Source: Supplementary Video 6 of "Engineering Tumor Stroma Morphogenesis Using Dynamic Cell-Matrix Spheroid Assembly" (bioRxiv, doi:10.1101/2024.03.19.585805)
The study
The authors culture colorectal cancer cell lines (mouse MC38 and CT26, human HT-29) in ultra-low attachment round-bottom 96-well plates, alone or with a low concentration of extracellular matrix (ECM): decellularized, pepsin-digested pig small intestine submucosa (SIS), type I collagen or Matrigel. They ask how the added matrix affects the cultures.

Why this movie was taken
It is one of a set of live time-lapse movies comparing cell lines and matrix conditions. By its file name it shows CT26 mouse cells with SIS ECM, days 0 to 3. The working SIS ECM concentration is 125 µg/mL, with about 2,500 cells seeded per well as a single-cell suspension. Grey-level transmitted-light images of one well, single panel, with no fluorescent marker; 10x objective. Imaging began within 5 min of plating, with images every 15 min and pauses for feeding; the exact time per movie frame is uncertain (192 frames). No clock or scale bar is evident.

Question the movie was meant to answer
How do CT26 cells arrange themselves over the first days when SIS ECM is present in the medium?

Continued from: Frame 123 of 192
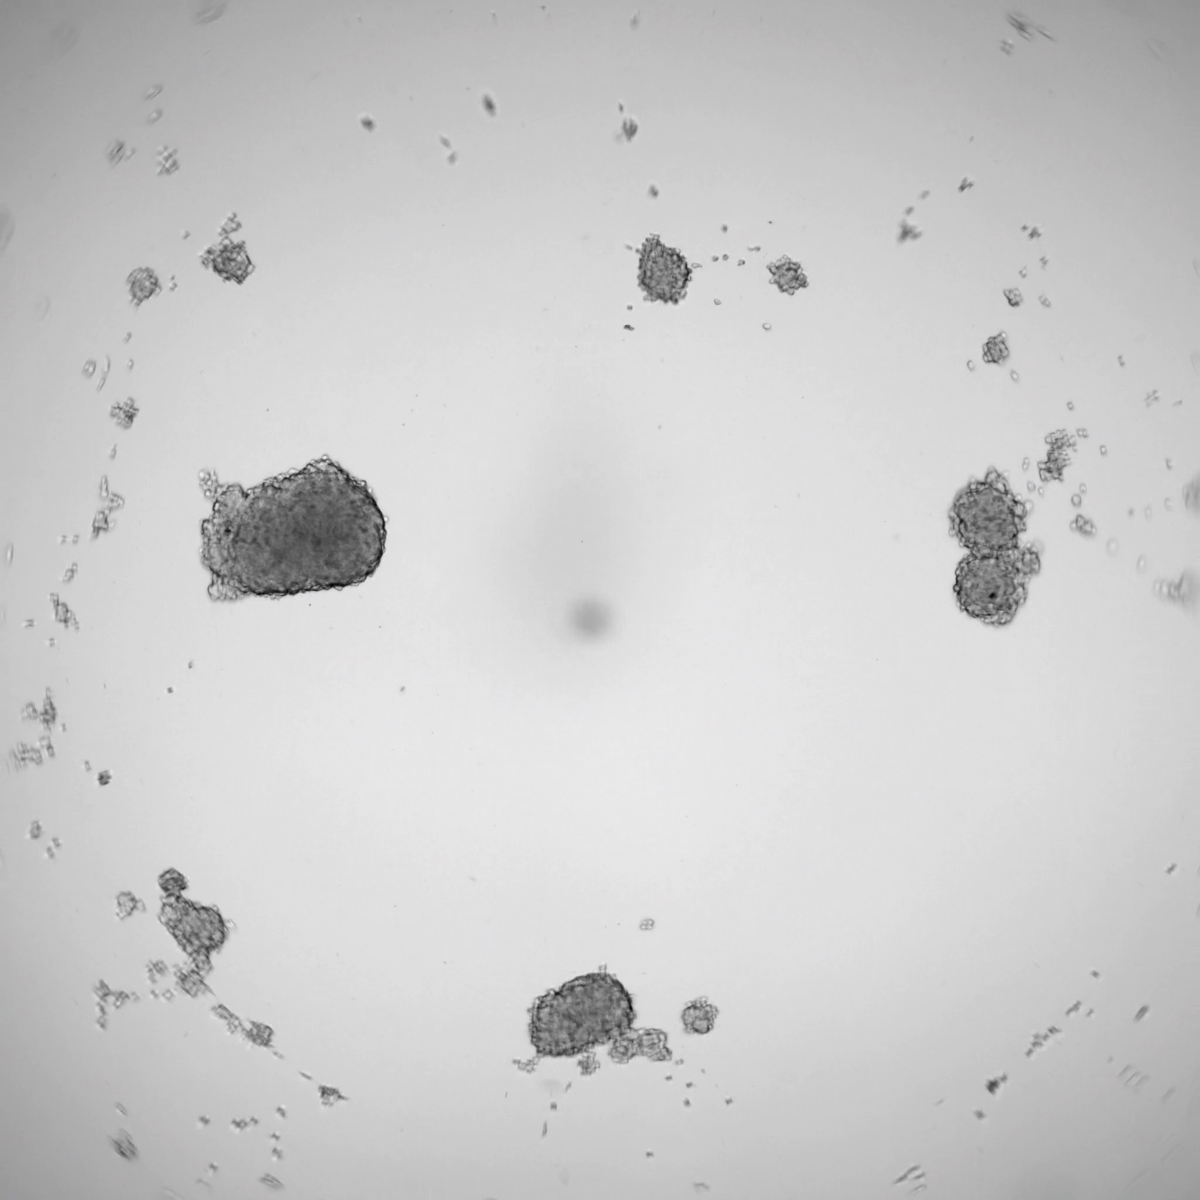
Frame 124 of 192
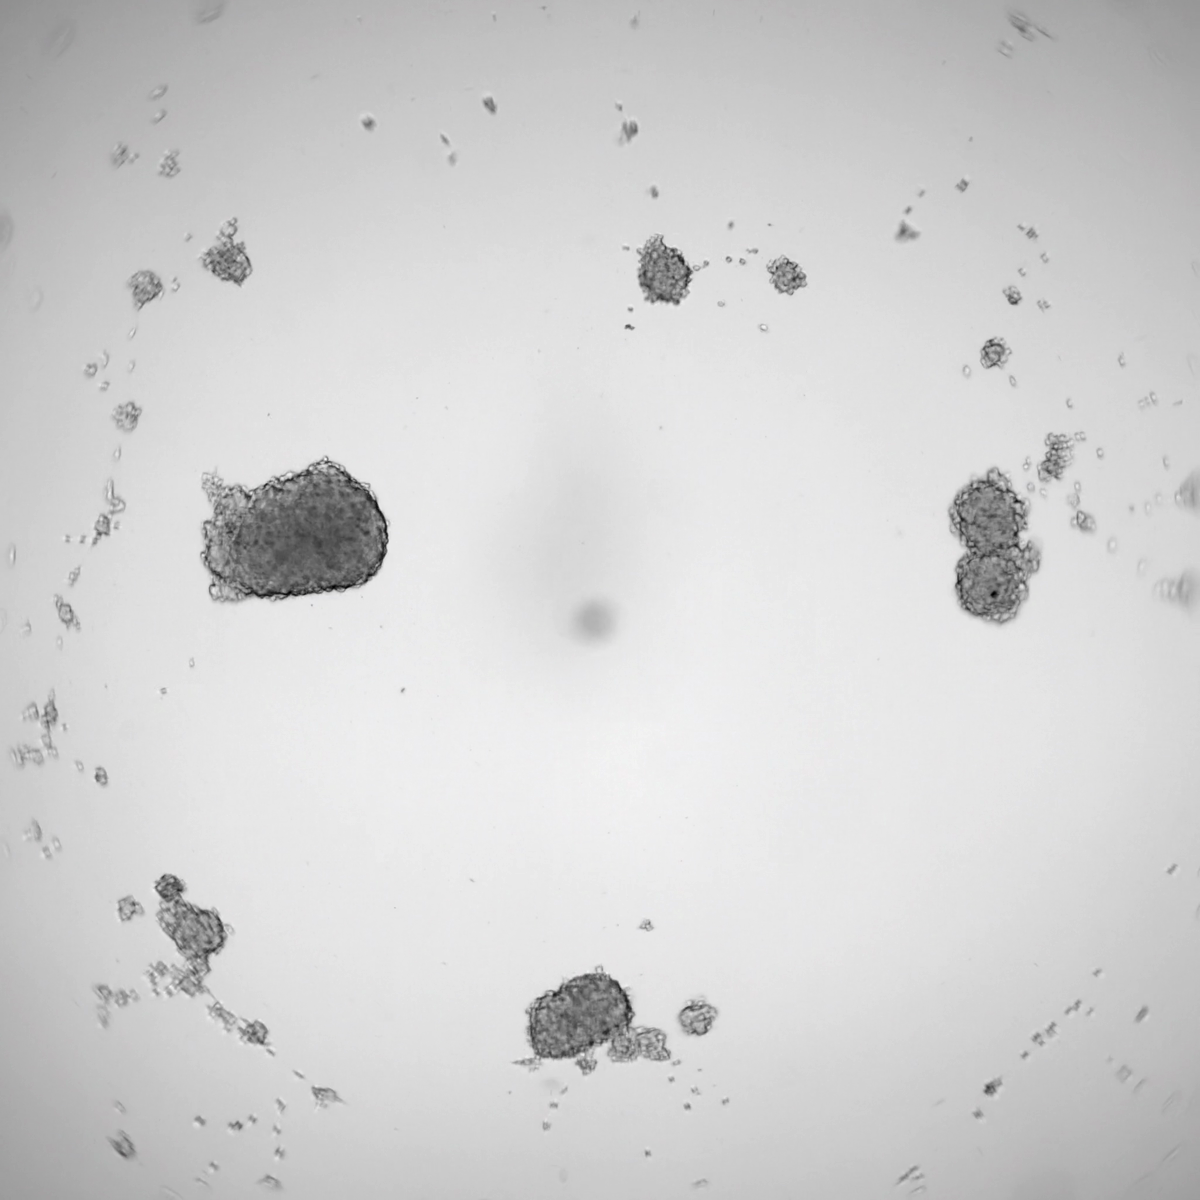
The CT26 tissues are in another slow step: over probably about 15 minutes, contacts are kept while loose cells are gathered in. On the lower flank, singles that lay beside the tissue's stalk now form a nearly continuous group with it. The newly docked clump has shifted slightly but stays joined by a narrow neck, so adhesion holds it while mixing has not visibly begun.

A thin, straight line can be made out between that stalk and the beaded string of cells, with another trailing from the string's far end. I earlier called the linking strands unseen, but fainter traces of these lines were already present in the previous frame; slightly different focus may make them clearer. They could be bundled SIS collagen pulled taut by actomyosin, or long cell protrusions, and either could carry tension.

The pair across the well keeps its boundary, and the large mass keeps its looser cap, as expected if neighbour exchange takes hours.

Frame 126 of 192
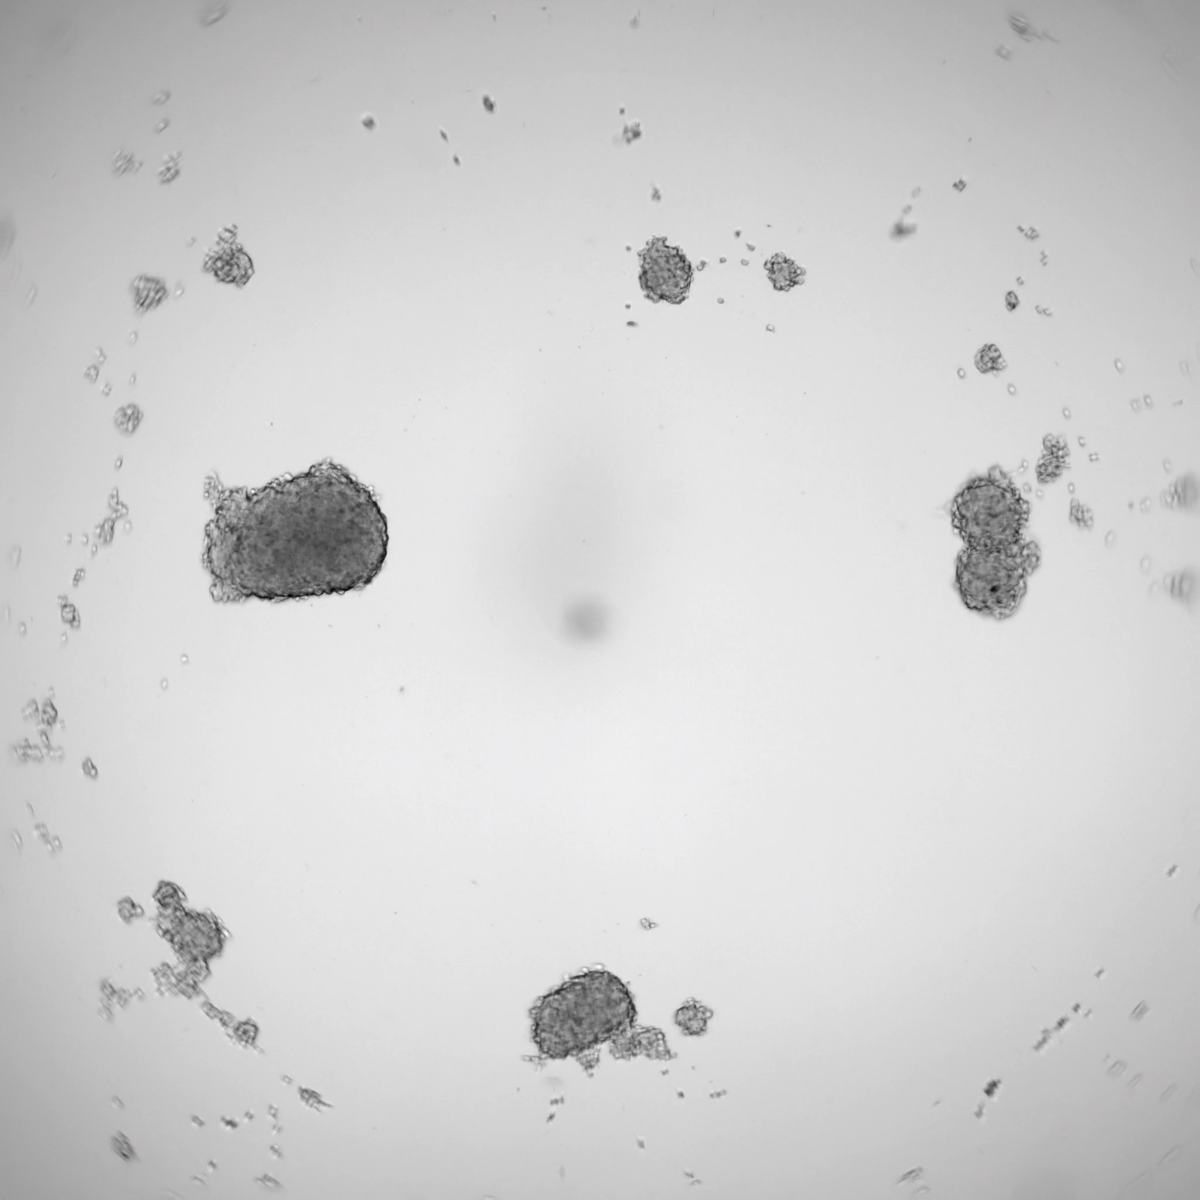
The CT26 tissues are reeling in neighbours along the strands that link them. Over probably about 30 minutes, the beaded string below the lower-flank tissue has moved a little toward it, and the spindle-shaped cells farther out have followed in the same direction, while the tissue itself has barely moved. That fits actomyosin pulling through a shared line, with the heavier body as anchor, although the line could still be bundled SIS collagen or cell protrusions.

Similar small approaches occur elsewhere: the free clump beside the lower oval has narrowed its gap, and clumps above the paired tissues have edged toward them. On the opposite lower flank, scattered cells have drawn into a tighter, straighter file, as if gathering along a fibre. A few singles near the wall instead moved away, so the pull is local and drift still contributes.

Between the paired lobes, the boundary looks less sharp, perhaps the start of mixing, but a slight focus change could do this. The large mass holds its shape.

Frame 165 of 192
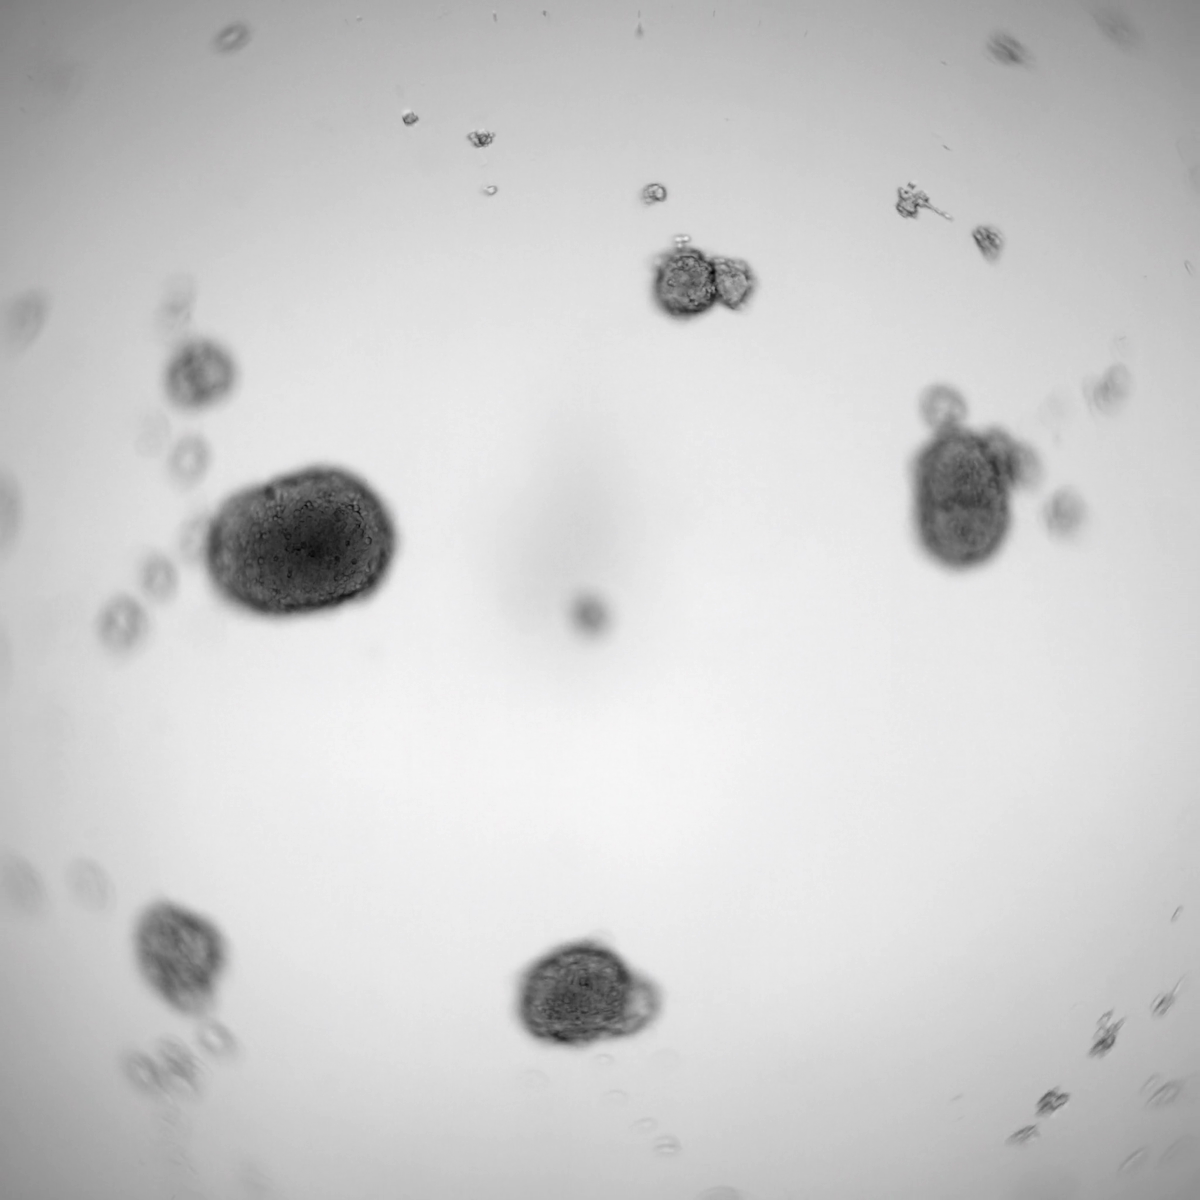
The CT26 tissues have gathered in most of their loose surroundings and now compact into smoother, separate spheroids. Over roughly ten hours, if frames are 15 minutes apart, the large mass has lost its ragged cap. The lower-flank tissue drew in the beaded clump on its strand, docked it within about three hours and is now a single body tapering toward the side where it docked. The free clump beside the lower oval has also docked and, with its satellites, forms a paler bulge. Cohesion plus cortical actomyosin tension would produce this. A changed focal plane softens edges and may hide some singles, but the cap went before the blur set in.

The paired lobes share one capsule-like outline yet keep a seam across the middle, so surface tension has rounded them faster than cells have mixed. That corrects my hint of mixing at frame 126. Small clumps have docked at the upper side of this body. Above, two formerly separate clumps have also met, still at the pinched stage.

Farther along that flank, a small group extends a thin, straight process toward a neighbour as the two draw together, suggesting that local traction continues. The spheroids still ring a bare centre, so merging remains regional.

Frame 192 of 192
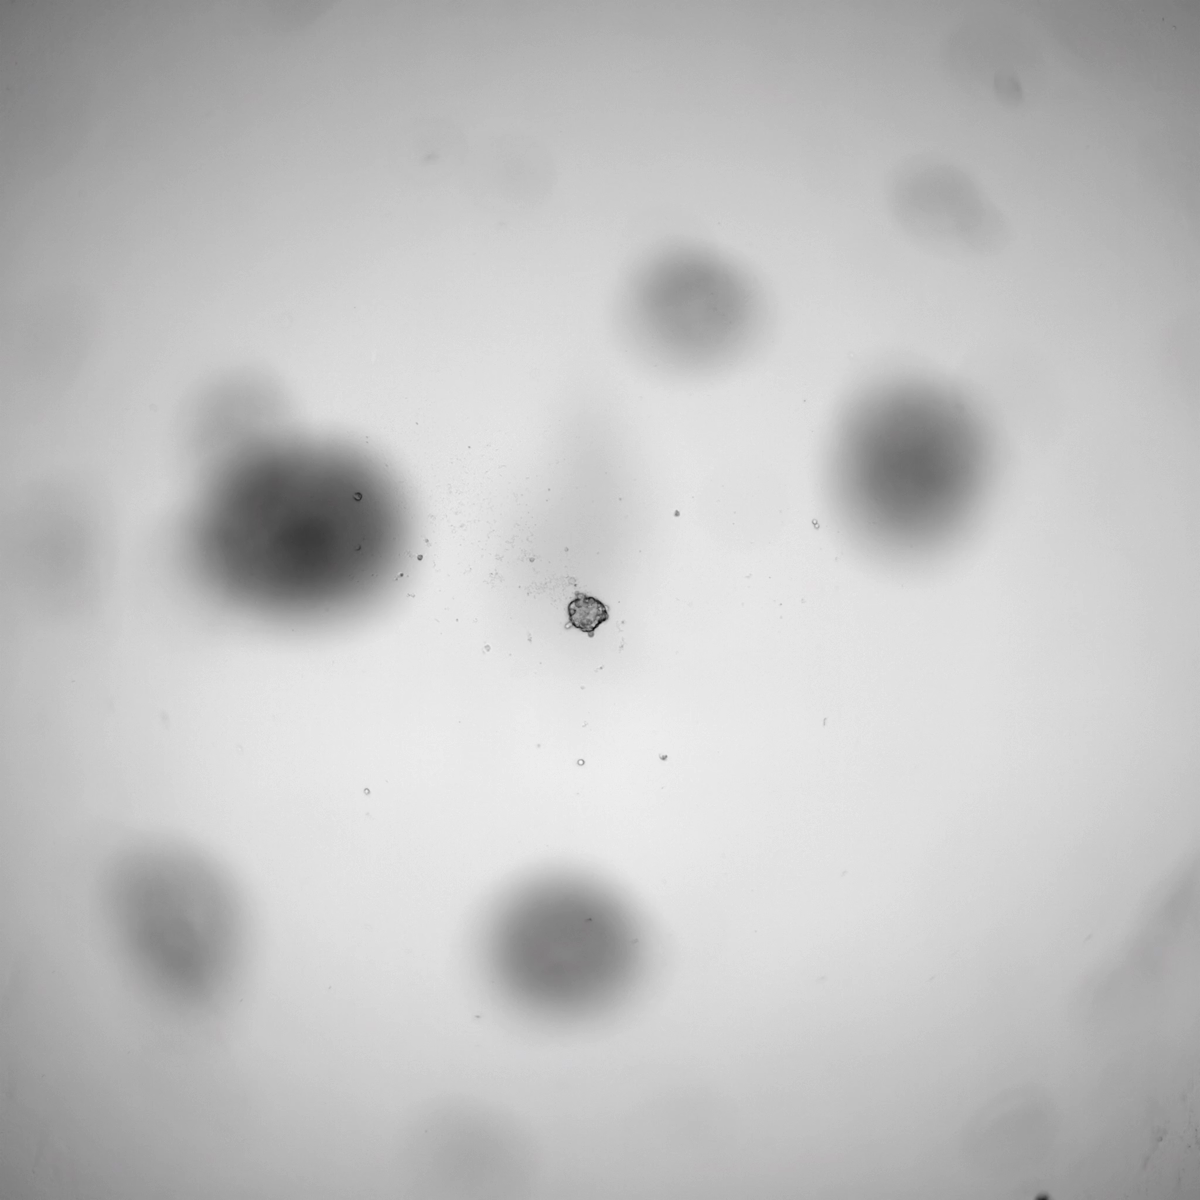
The CT26 tissues end as several spheroids, not one, with some fusions unfinished. Over about seven hours, if frames are 15 minutes apart, the paired lobes and the clumps on their flank have become a nearly round core, but about an hour before the end a paler clump still bulged from its top. The doublet above and the lower oval likewise still carried a paler lobe then. Their even roundness now is mostly blur, because focus has since dropped to the floor, and seams or stray cells cannot be judged. Small clumps have moved against the large mass and the lower-flank tissue, and on the upper flank the two small groups I saw approaching have met as one elongated body. Cohesion and cortical tension probably drive this.

The former pair and the lower oval have moved inward by about a tenth of their distance from the centre, and the upper doublet slightly, while the large mass has not. Remaining matrix tension or downhill rolling could cause this; their failure to reach the centre still suggests retention by SIS strands or the wall.

The central clump, now sharp, keeps its place, with rounded cells bulging at its edge, either loosely attached or blebbing. Little changes over the last hour, so merging remains regional.

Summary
CT26 cells denied a floor to grip can bind only each other or the SIS collagen, and local adhesion followed by tension turns them into tissues. Times assume 15 minutes per frame (about 48 h); if the movie spans three full days, they stretch by half. In the first hour, round single cells sink and gather loosely at the bottom, then begin to knot into clumps (frames 1–5). A branched network then creeps inward until a linking chain parts at about 5–6 h (frames 22–23), and by about 9 h its centre is a dense, lobed body. From about 7 h the clumps around the bare floor move outward, and this continues until about 28 h (frame 112). The main body and the cord beside it touch at about 13 h (frame 54), move outward together and fuse. Neighbours along the ring dock and round up over hours from about 22 h, gathering in satellites. Cohesion and actomyosin tension probably drive this, perhaps acting partly through SIS strands. CT26 cells lack E-cadherin (PMC11079191), so other adhesion molecules or integrin–collagen links must supply the cohesion. The movie ends with several separate spheroids around a small central clump.

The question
With SIS ECM present, CT26 cells arrange themselves into several compact spheroids spread around the well, not one central spheroid. The movie answers this clearly for this well: it shows scattered cells (frame 1), a loose central crowd (frame 5), separate tissues around a bare centre (frames 71–103), pairwise fusion (frames 88–187) and several bodies at the end (frame 192). The study's companion movies help with what SIS does. CT26 cells alone form one central disc within the first frames and then one round spheroid. With Matrigel they form one main central spheroid with small satellites. With collagen I many bodies stay spread out, and MC38 cells with SIS also clear a floor inside a ring of clumps. Retention and dispersal therefore go with collagen-rich matrix, but these are single wells and the matrix is unlabelled. Late fusion was continuing, so a single spheroid could still form later.

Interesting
First, the tissues settle away from the lowest point. The central clump and the ring tissues come into focus in different planes (frames 103, 192), suggesting that the ring is held up the wall. The outward movement began soon after the linking chain parted, as a torn, retracting SIS network would predict. I am fairly sure of retention, less of its cause. Label the collagen, add blebbistatin, digest the matrix with collagenase, and repeat the comparison in many wells.

Second, thin, straight lines join cell groups that approach each other (frames 121–126), and the clump on one such line then docked on its larger neighbour (frames 126–142). The lines could be tensed collagen bundles or cell protrusions. I am fairly sure of the lines, unsure of their identity. Image collagen by second-harmonic generation with membrane-labelled cells, then cut a line by laser and look for recoil.

Third, the paired tissues shared a rounded outline while a seam persisted (frames 153–170). Surface tension may outpace cell mixing, which would keep neighbouring populations apart. I am moderately sure, since focus limits the view. Fuse differently labelled spheroids and measure mixing, with and without SIS.

